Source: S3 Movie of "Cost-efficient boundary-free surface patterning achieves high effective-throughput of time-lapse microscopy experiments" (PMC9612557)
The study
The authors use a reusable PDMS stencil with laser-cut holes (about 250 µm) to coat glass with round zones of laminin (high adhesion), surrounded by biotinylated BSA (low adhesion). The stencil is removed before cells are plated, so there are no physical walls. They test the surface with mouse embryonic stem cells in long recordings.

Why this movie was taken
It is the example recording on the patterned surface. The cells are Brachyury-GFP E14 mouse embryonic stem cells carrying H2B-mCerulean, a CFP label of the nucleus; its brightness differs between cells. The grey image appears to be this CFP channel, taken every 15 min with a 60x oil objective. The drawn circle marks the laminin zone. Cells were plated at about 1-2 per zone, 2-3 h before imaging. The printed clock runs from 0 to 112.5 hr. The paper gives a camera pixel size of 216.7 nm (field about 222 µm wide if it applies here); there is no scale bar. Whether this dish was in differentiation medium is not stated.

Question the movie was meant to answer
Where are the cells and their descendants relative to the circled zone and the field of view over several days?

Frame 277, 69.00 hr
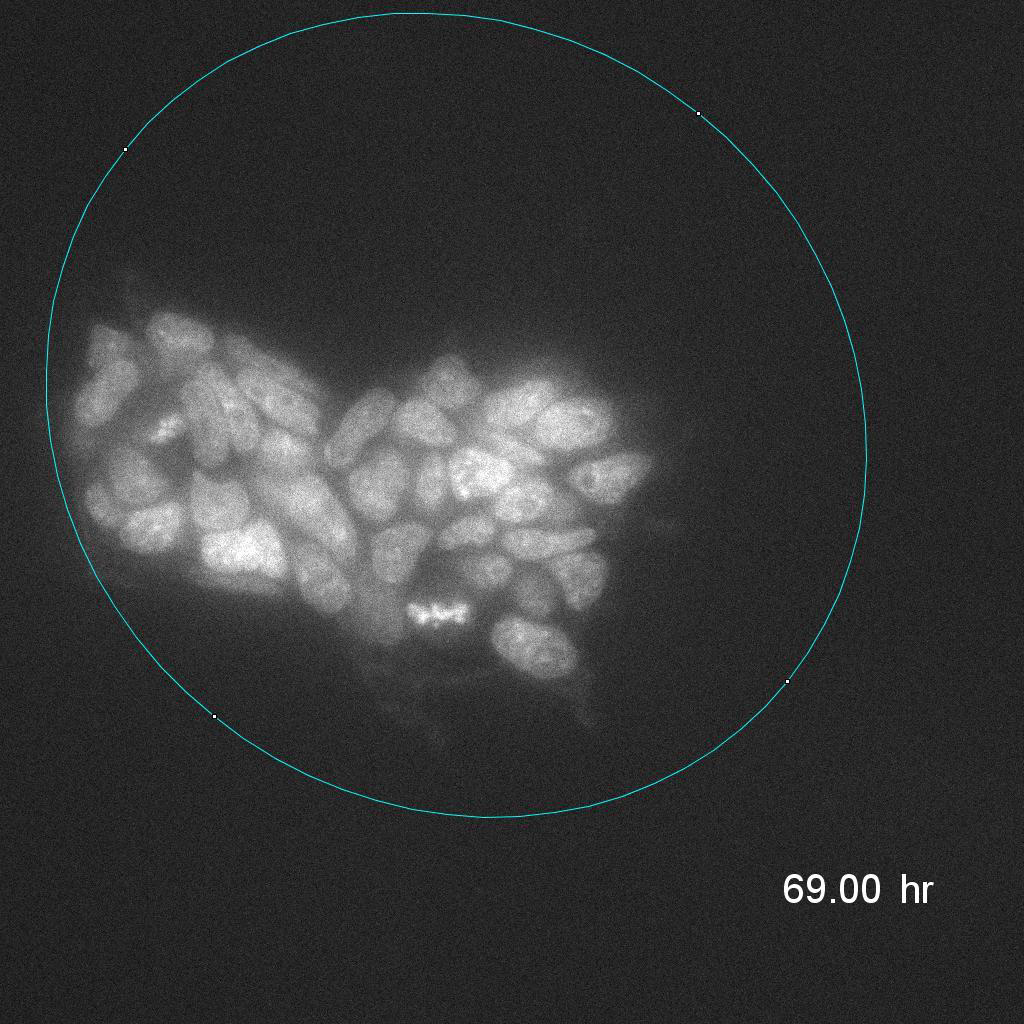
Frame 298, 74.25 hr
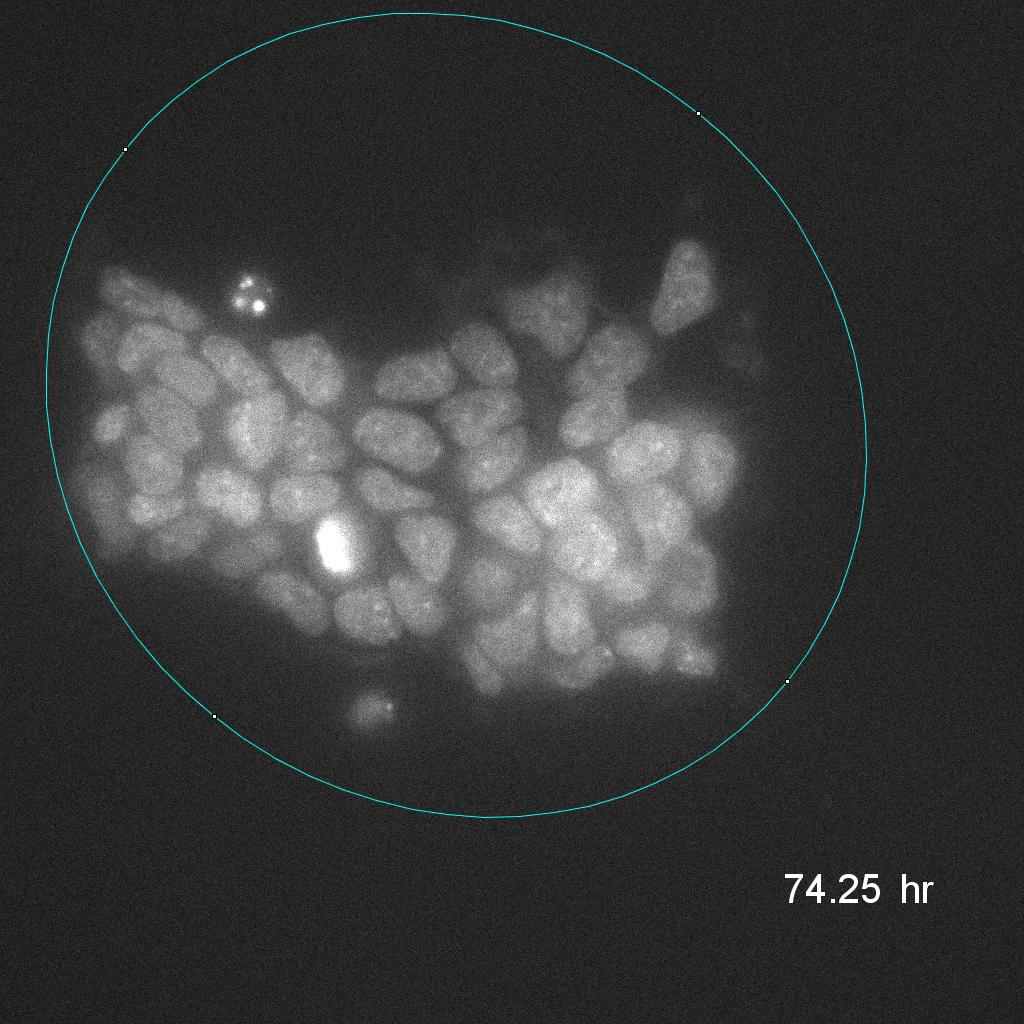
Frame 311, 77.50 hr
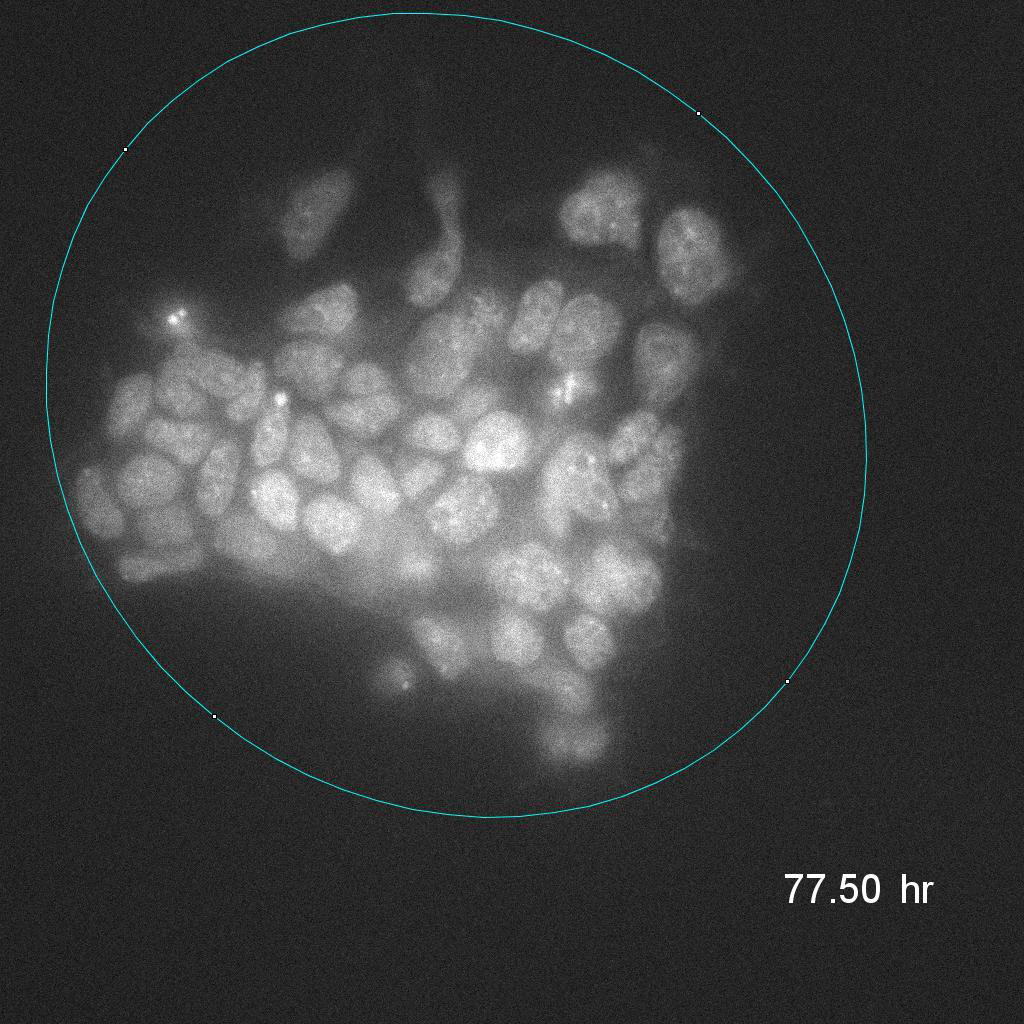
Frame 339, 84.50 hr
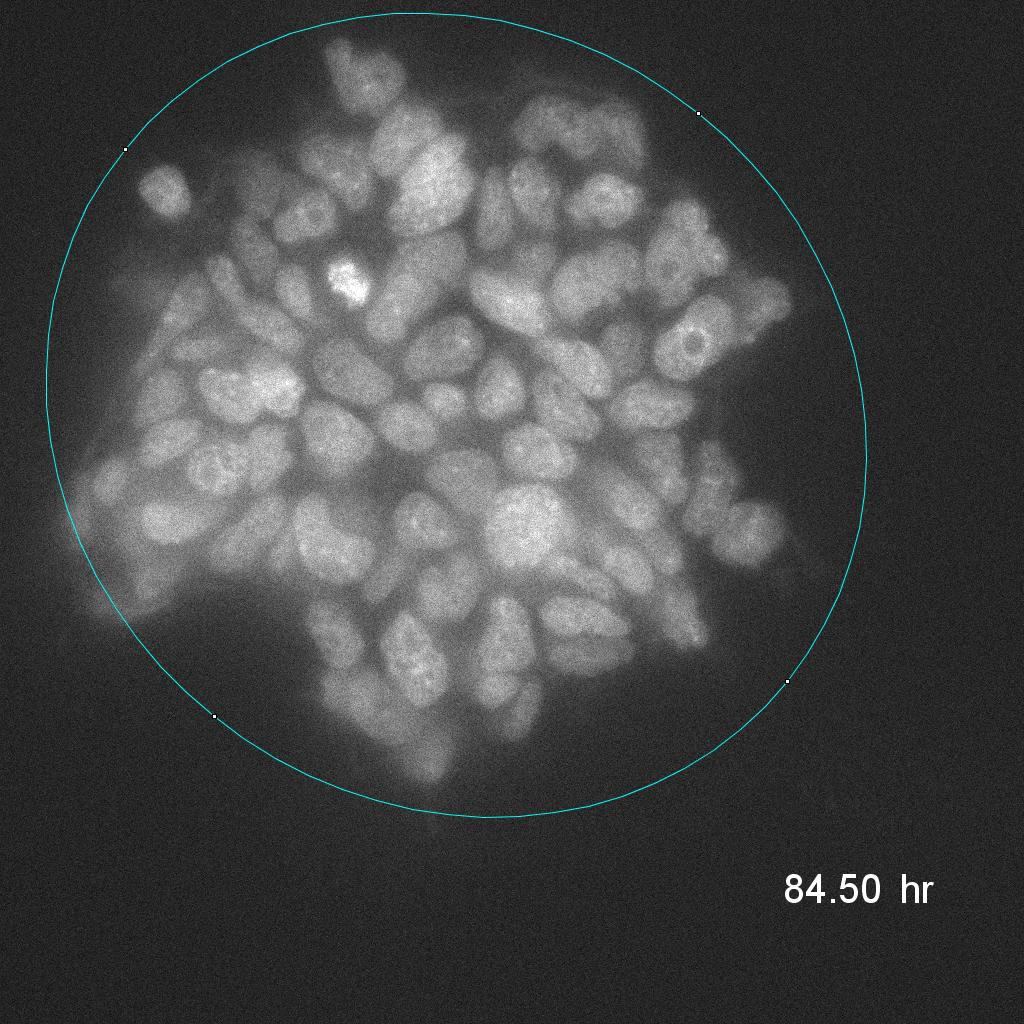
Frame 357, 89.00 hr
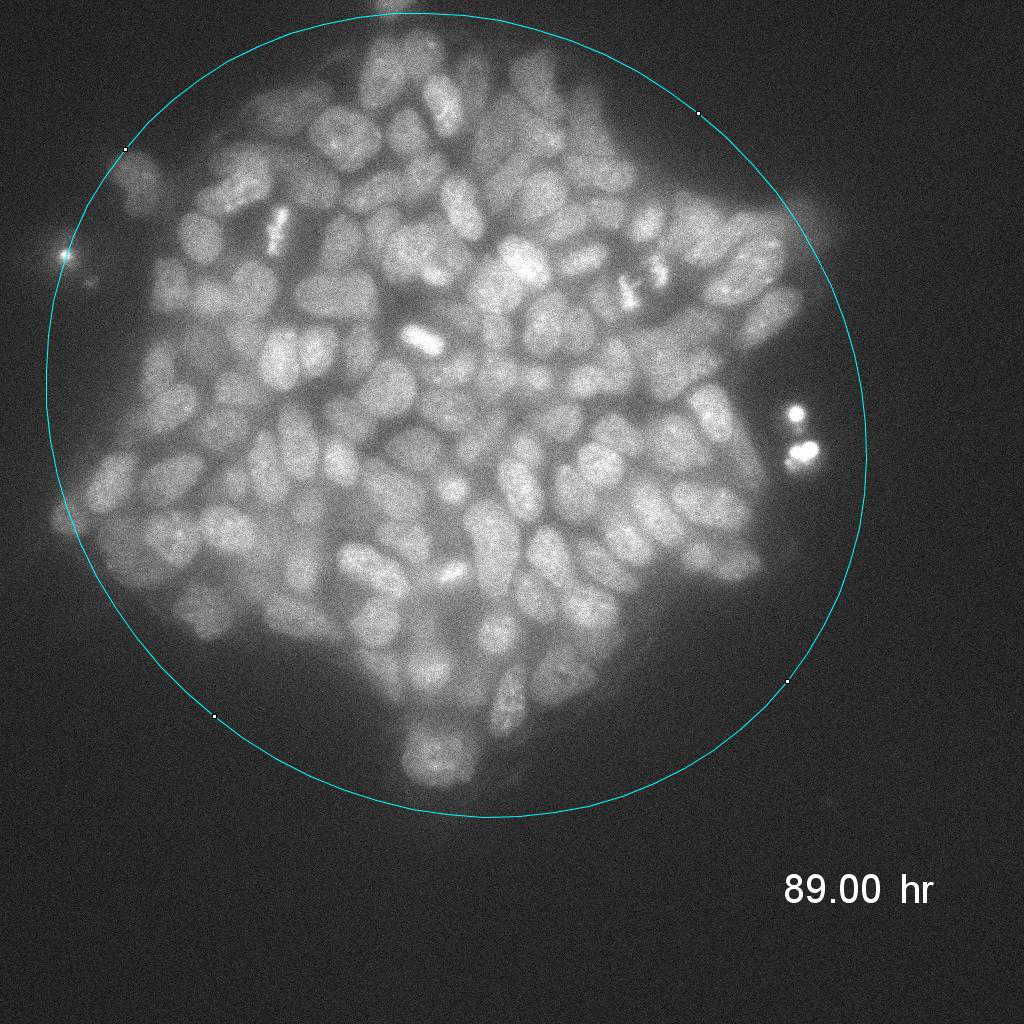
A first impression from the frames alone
Round dark hollow with a bright chromatin crescent, pressed against an intact nucleus. Seen: at 80.25 hr a round dark hollow, roughly 6-8 µm across by eye at the paper's scale, has a very bright crescent on one side and abuts a bright, intact nucleus. A second small bright body lies in a round dim cell nearby. The notes mention neither, and neither looks like a metaphase plate or a bead cluster. Known: early apoptosis can push chromatin into crescents, and engulfed cells sit in vacuoles that indent the host nucleus. Inference: this could be an engulfed or entotic cell inside a neighbour, an early apoptotic nucleus, or a vacuole. It would be a direct look at how the colony disposes of dead cells, which the notes only guess at.

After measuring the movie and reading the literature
A probable dying nucleus fades against a neighbour
In one event in one movie, a small ring of bright chromatin, most likely a dying nucleus, appears in a mouse stem cell colony, presses a notch into a healthy neighbouring nucleus and fades within about an hour, while the neighbour goes on into cell division.

What cannot be tested comes first: this file has one nuclear channel and one plane, so neither death nor engulfment can be proved. What follows is one event in one movie.

The first reader saw, in one still, a dark hollow with a bright crescent against an intact nucleus. The pixels confirm it and add a history. Nothing is there at 79.5 h. At 79.75 h a faint angular ring lies about 18 µm, centre to centre, from the nucleus it will touch. At 80.0 h it is a brilliant, nearly closed ring 9.5 µm across, with a bead on its rim, pressed into that nucleus. At 80.25 h it is a crescent 7.8 µm across; by 80.5 h a dim hollow in a notch remains, then a thin spike. There is no image shift; focus declines slightly as the ring fades.

It is not a mitosis: mitotic rings found by the same detector are thick, ragged and saturated, and this ring gives no daughters. The neighbour, however, does enter mitosis, with prophase texture at 81.25 h and a plate at 81.5 h. A gap between cells would not have a rim brighter than the surrounding nuclei, as this has at 80.0-80.25 h.

The best reading, at about 75%, is a dying nucleus whose chromatin lines the nuclear rim, as described in H2B-GFP HeLa cells. Against it, the round beads expected next never appear, the ring grows and brightens between its first two frames, and its source nucleus was not identified. A hollow in the neighbour's own nucleus stays possible, at about 15%, because the separate ring at 79.75 h is tied to the later one by a single 15 min link.

Engulfment by this neighbour is about 35%. The notch and in-place fading favour it; tight contact, lysis or focus loss could look the same.

The second small body is a bead pair that lies at a notch in a dim nucleus. Its contrast holds near 40 until 81.25 h, then falls to 14 by 83.25 h, but its summed signal rose before falling. It is compatible with clearance, no more.

S4 shows no comparable ring, 0 of 1, but is sparse and at half resolution. The source paper says nothing of death or clearance, and Fig 4C skips this time. Engulfment of apoptotic cells by early mouse embryo cells is established, fixed and live (the nearest). What is left is a single example of a probably known process, with an unusual time order that needs a membrane label and more events.

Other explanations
(1) Mitotic ring or plate: about 2%. Mitotic rings found by the same detector (frames 401, 414, 417) are thicker, saturated and ragged; this ring gives no daughters. The neighbour does divide but was separate and intact. (2) Gap between cells at different heights: about 3%. The rim reaches 245-252 at 321-322 where the neighbour averages 208; at 320, though, the rim (max 208) is no brighter than the neighbour. (3) A vacuole or fold in the neighbour's own nucleus, chromatin wrapping a hollow: about 15%. For: the rim at 321 is continuous with that nucleus, horns at 323 and the spike at 324-326 extend from it. Against: a separate ring at 320, which depends on one 15 min link (centre shift about 33 px, 7 µm). (4) Entosis of a live cell: about 5%. The bright rim is on the far side too and no intact inner nucleus is seen. (5) Loss of focus as the cause of fading only: not excluded.

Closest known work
Nearest: PMC7290028 (opened), time-lapse of H2B-GFP aneuploid mouse cells with nuclear condensation, apoptotic bodies and engulfment by epiblast neighbours, with a membrane label; same process live, but in embryo chimaeras. PMC8085119 (opened): mouse blastocyst cells engulf over 20% of apoptotic cells; fixed. PMC4807926 (opened): H2B-GFP apoptosis stages including peripheral-only chromatin; drug-treated HeLa, no neighbours. PMC5101832 (opened): ESCs inside MSCs in a large vacuole by entosis; different partners. PMC10907354 and PMC11390485: abstract openings only. Left as new: only the timing of one ring-stage nucleus beside an ESC that enters mitosis about 1.5 h after contact; the passages read do not describe that.

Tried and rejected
Tracing the ring to one nucleus at 319: two sharp dim nuclei persist; a faint out-of-focus nucleus is a candidate, not secure. Origin from the floating bead cluster: its blur is still about 85 px from the ring at 320 and remains at 321, so rejected. Integrated ring intensity: contaminated by the neighbour. Pairing the neighbour's daughters at 329-331: ambiguous, another cell divides beside it. First detector pass dominated by the printed clock, then masked. A single bead at 309-313 beside nuclei drops in contrast (71 at 311, 37.5 at 313), but its track is unreliable from 312 on, and it is supporting colour only. My earlier figure of 14 µm for ring to neighbour at 320 was wrong and is corrected to about 18 µm centre to centre.

